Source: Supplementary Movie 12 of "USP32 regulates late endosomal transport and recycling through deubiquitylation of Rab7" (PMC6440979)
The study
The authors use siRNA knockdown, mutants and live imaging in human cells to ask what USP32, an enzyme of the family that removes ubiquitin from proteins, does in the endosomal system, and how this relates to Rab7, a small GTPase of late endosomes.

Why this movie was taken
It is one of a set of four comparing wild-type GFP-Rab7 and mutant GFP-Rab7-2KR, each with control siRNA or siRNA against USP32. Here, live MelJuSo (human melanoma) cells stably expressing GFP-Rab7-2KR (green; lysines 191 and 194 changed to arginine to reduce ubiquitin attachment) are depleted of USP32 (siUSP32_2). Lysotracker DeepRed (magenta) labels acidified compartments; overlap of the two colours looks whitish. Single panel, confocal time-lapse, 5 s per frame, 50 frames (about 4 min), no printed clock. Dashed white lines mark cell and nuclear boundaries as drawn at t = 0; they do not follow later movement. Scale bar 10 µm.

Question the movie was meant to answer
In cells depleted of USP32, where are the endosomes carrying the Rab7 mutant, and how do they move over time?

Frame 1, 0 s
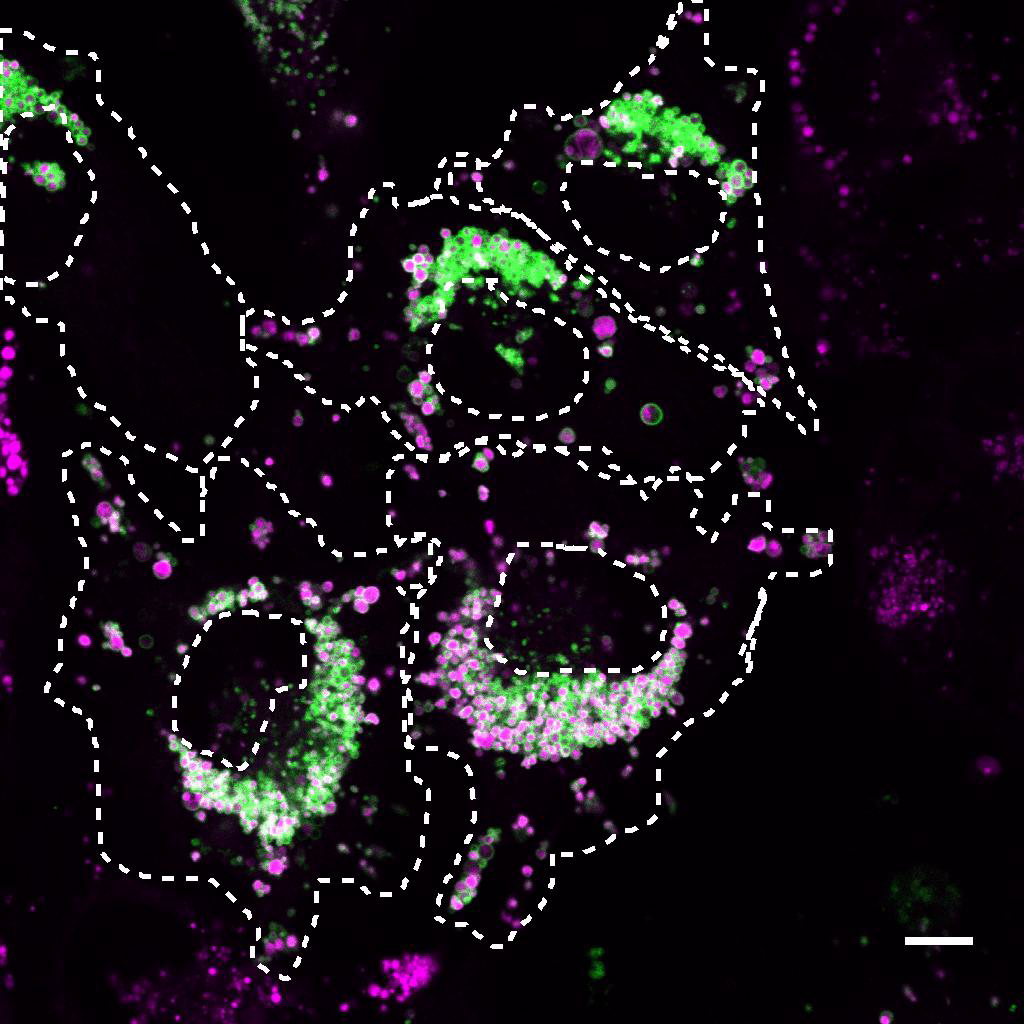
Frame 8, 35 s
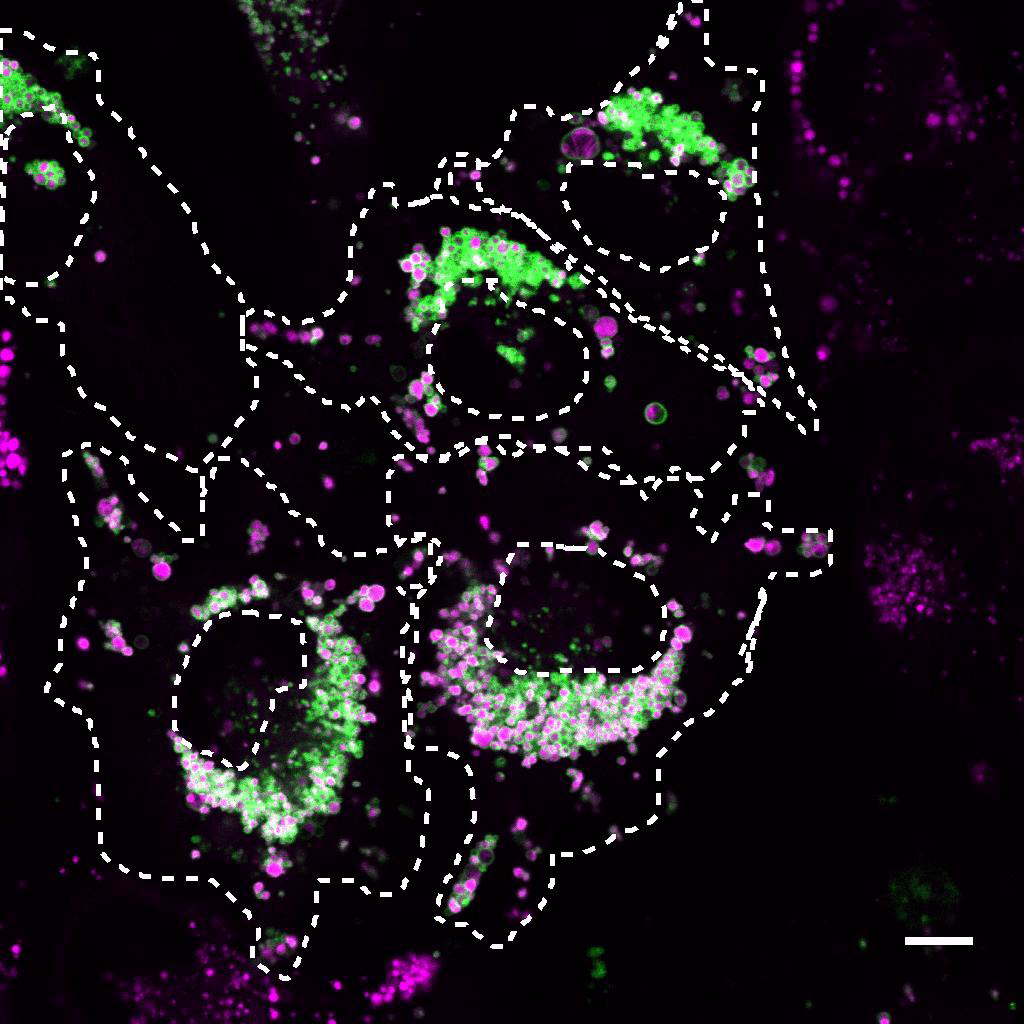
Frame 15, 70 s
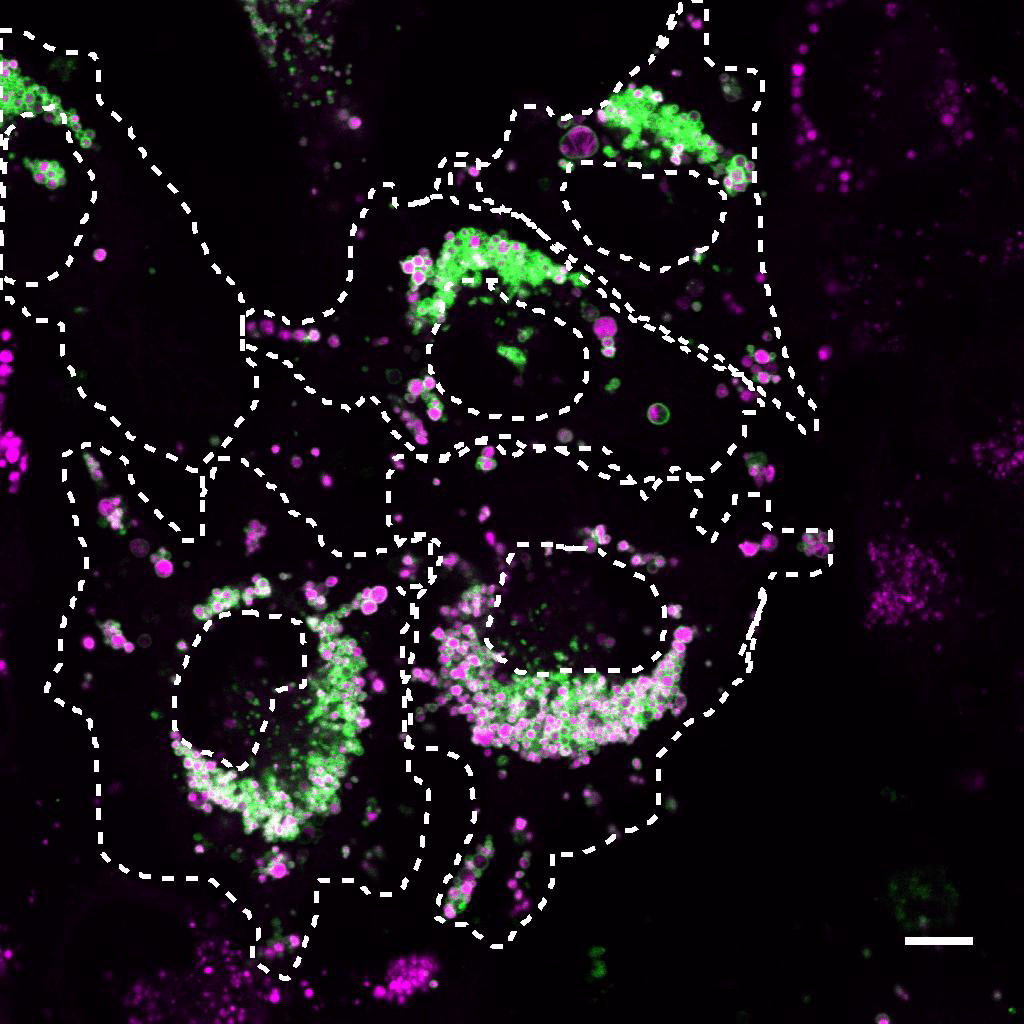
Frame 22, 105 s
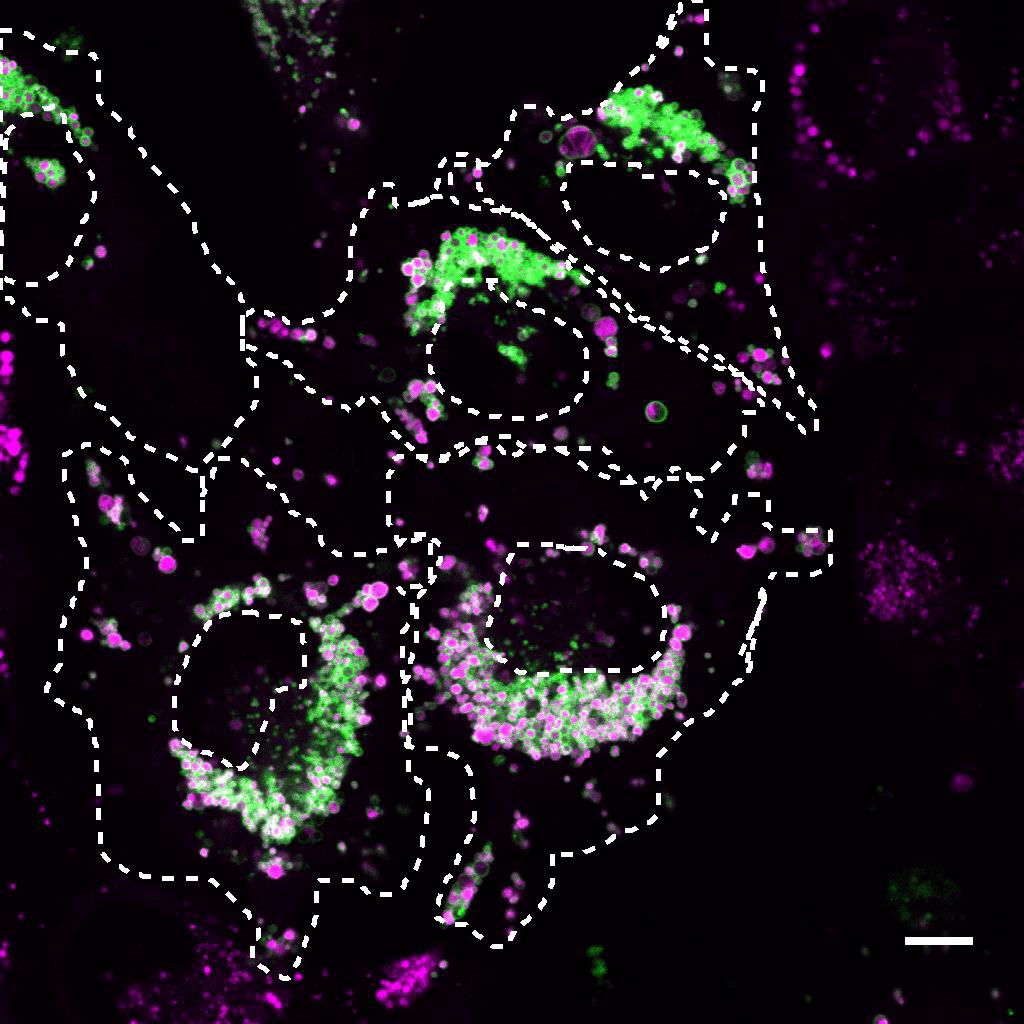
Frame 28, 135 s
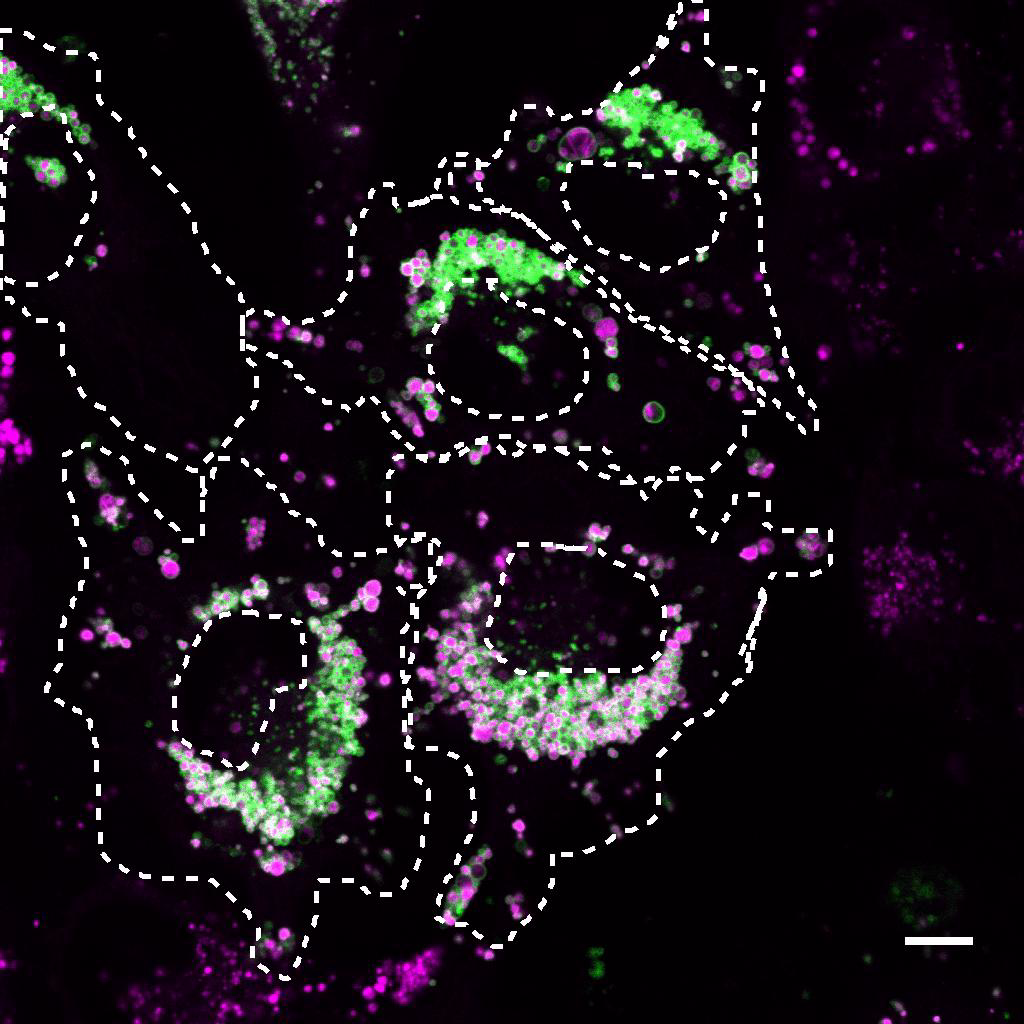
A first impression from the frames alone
Layered crescents: small Rab7-rich, Lysotracker-poor organelles face the nucleus, while acidic, thin-coated organelles lie outside and at the periphery. Seen: in both lower cells the nucleus-facing side is dominated by small Rab7-2KR organelles with little Lysotracker. The outer rim and sparse cytoplasm hold larger Lysotracker-filled organelles, often with thin Rab7 coats. The layering lasts four minutes. Established: in several other cell types, peripheral lysosomes are reported as less acidic than perinuclear ones, so this looks like the reverse. Inference: the cloud may be sorted by maturation or Rab7 load, with Rab7-heavy membranes pulled hardest inward. Alternatively, small vesicles may simply fit the thin space beside the nucleus, or carry too little dye to detect.

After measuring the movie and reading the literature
Greener nuclear side of some endosome crescents
In three of four cells in this movie the side of the endosome cluster facing the nucleus shows more Rab7 relative to acid dye than the outer side, but only one cell shows it clearly organelle by organelle, and the outlying organelles look more magenta mainly because they carry less Rab7.

Late endosomes in these melanoma cells gather in a crescent beside the nucleus. The first reader saw small, Rab7-rich, dye-poor organelles facing the nucleus and larger acidic, thinly coated ones outside, and suggested a reversed acidity map or sorting by Rab7 load.

What counts against it comes first. Followed organelle by organelle, the trend is clear in one of three cells: strong in the lower-right (rho 0.45-0.56), weak in the upper-middle (0.09-0.30) and slightly opposite in the lower-left. A fourth cell shows none. The size difference is not confirmed in any of the three. Even in the best cell the green region is a patch; magenta organelles touch the nucleus at its flanks.

What remains is a colour tilt in three of four cells. The Lysotracker/GFP ratio is 1.35 to 1.54 times higher in the outer third than the inner, steady over four minutes. Comparing both edges at the same depth inside the cloud lowers this to 1.12-1.58. In two of these cells the nuclear edge has less dye at similar GFP, so a real local patch is likely there.

Does it depend on the experiment? Simple thirds show a tilt in 14 of 17 cells across four conditions, but depth matching leaves six: three of four here, one of six wild-type control cells, one of three wild-type depleted cells and one of four mutant control cells. That is four of seven depleted against two of ten control cells. With one movie per condition and an arbitrary cut-off, no dependence on USP32 or the mutation can be claimed or excluded.

The acidity reading is not supported. At matched apparent size, scattered organelles have less Rab7 (45-59 against 69-94) but no consistent excess of dye (82, 150, 207 against 108, 168, 190). They look magenta mainly because they carry less green. Scattered medium and large organelles in wild-type control cells do show more dye than cloud ones, but the dye is not a pH measurement, it rises with size and many pixels are saturated. Ratiometric work in another cell type finds pH rising away from the nucleus.

The likeliest account is an ordinary mixed population arranged in patches and exaggerated by edge and crowding optics. Focus beside the thick nucleus is the main rival. Cause is untested: there is no z-stack, pH probe, LAMP1 or motor readout.

The paper shows or plots no such ratio. The nearest paper describes the same cloud in the same cell line as a maturation hub; all that is left as new is the nucleus-facing dye-poor patch in some cells. Interest is low.

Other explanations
(1) Geometry/focus: near the nucleus the section cuts less lumen. Probability 0.25 as main cause. For: the inner rim of the lower-right arc is blurrier than the outer (0.13-0.18 versus 0.18-0.23); small green dots lie inside nuclear outlines. Against: the middle third is about equally blurred with normal R/G; magenta organelles touch the nucleus at the horns. Needs a z-stack; cannot be run.
(2) Local sorting in USP32-depleted cells (enlarged, crowded endosomes), with or without 2KR. Probability 0.12. For: depth-matched tilt in 4 of 7 siUSP32 cells versus 2 of 10 siCtrl. Against: one movie per condition, arbitrary 1.10 cut-off, and one siUSP32 cell reversed (0.74/0.94); far too few cells. 
(3) Rab7 load pulling membranes inward. Probability 0.08. For: the paper reports more RILP binding by 2KR. Against: 2KR control meets the depth-matched test in only 1 of 4 cells; GFP does not fall outward at matched depth in any of the four main-movie cells in the deeper band, although it falls in the lower-right and upper-middle organelle data (rho -0.27 to -0.35).
(4) Periphery more acidic (reversed pH map). Probability 0.03. Against: dye is lower in small and medium scattered organelles and only slightly higher in large ones; Lysotracker is not ratiometric and rises with blob size (rho 0.33-0.57). In GFP-Rab7 siCtrl scattered dye is higher in medium and large blobs (175 versus 141, 208 versus 140), which counts for it. 
(5) Bleaching or drift: rejected; the ratio is stable in time.

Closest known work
Nearest: PMC4930482 (opened), same cell line: most Lysotracker-positive vesicles sit in a perinuclear cloud proposed as a maturation hub, with a sparse mobile periphery. Left as new: at most, a nucleus-facing dye-poor, Rab7-rich patch within the cloud, in some cells. 
PMC12864862 (opened): ratiometric lysosomal pH in U2OS rises with distance from the nuclear envelope; different probe, cells and length scale. 
PMC3200357 (opened): Rab7-only, LAMP1-only and double-positive vesicles coexist; no inner/outer position in the passages found. 
PMC10990177 (not opened, search listing only): perspective on lysosome heterogeneity. Johnson et al. 2016, cited by PMC12864862, was not opened.

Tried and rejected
Whole-crescent correlation mixed composition differences along the crescent with distance; its nuclear fill failed in 4 cells, so nuclei were hand-traced. Inner/outer thirds suggested a tilt in 14 of 17 cells regardless of condition; my first draft relied on it, but edge-depth matching cut this to 6 of 17, so the claim of a general tilt is withdrawn. A first sector run printed nothing. Blob detection is incomplete in saturated crowds. Three literature searches on lysosome position and dye or pH found no report of this layering.

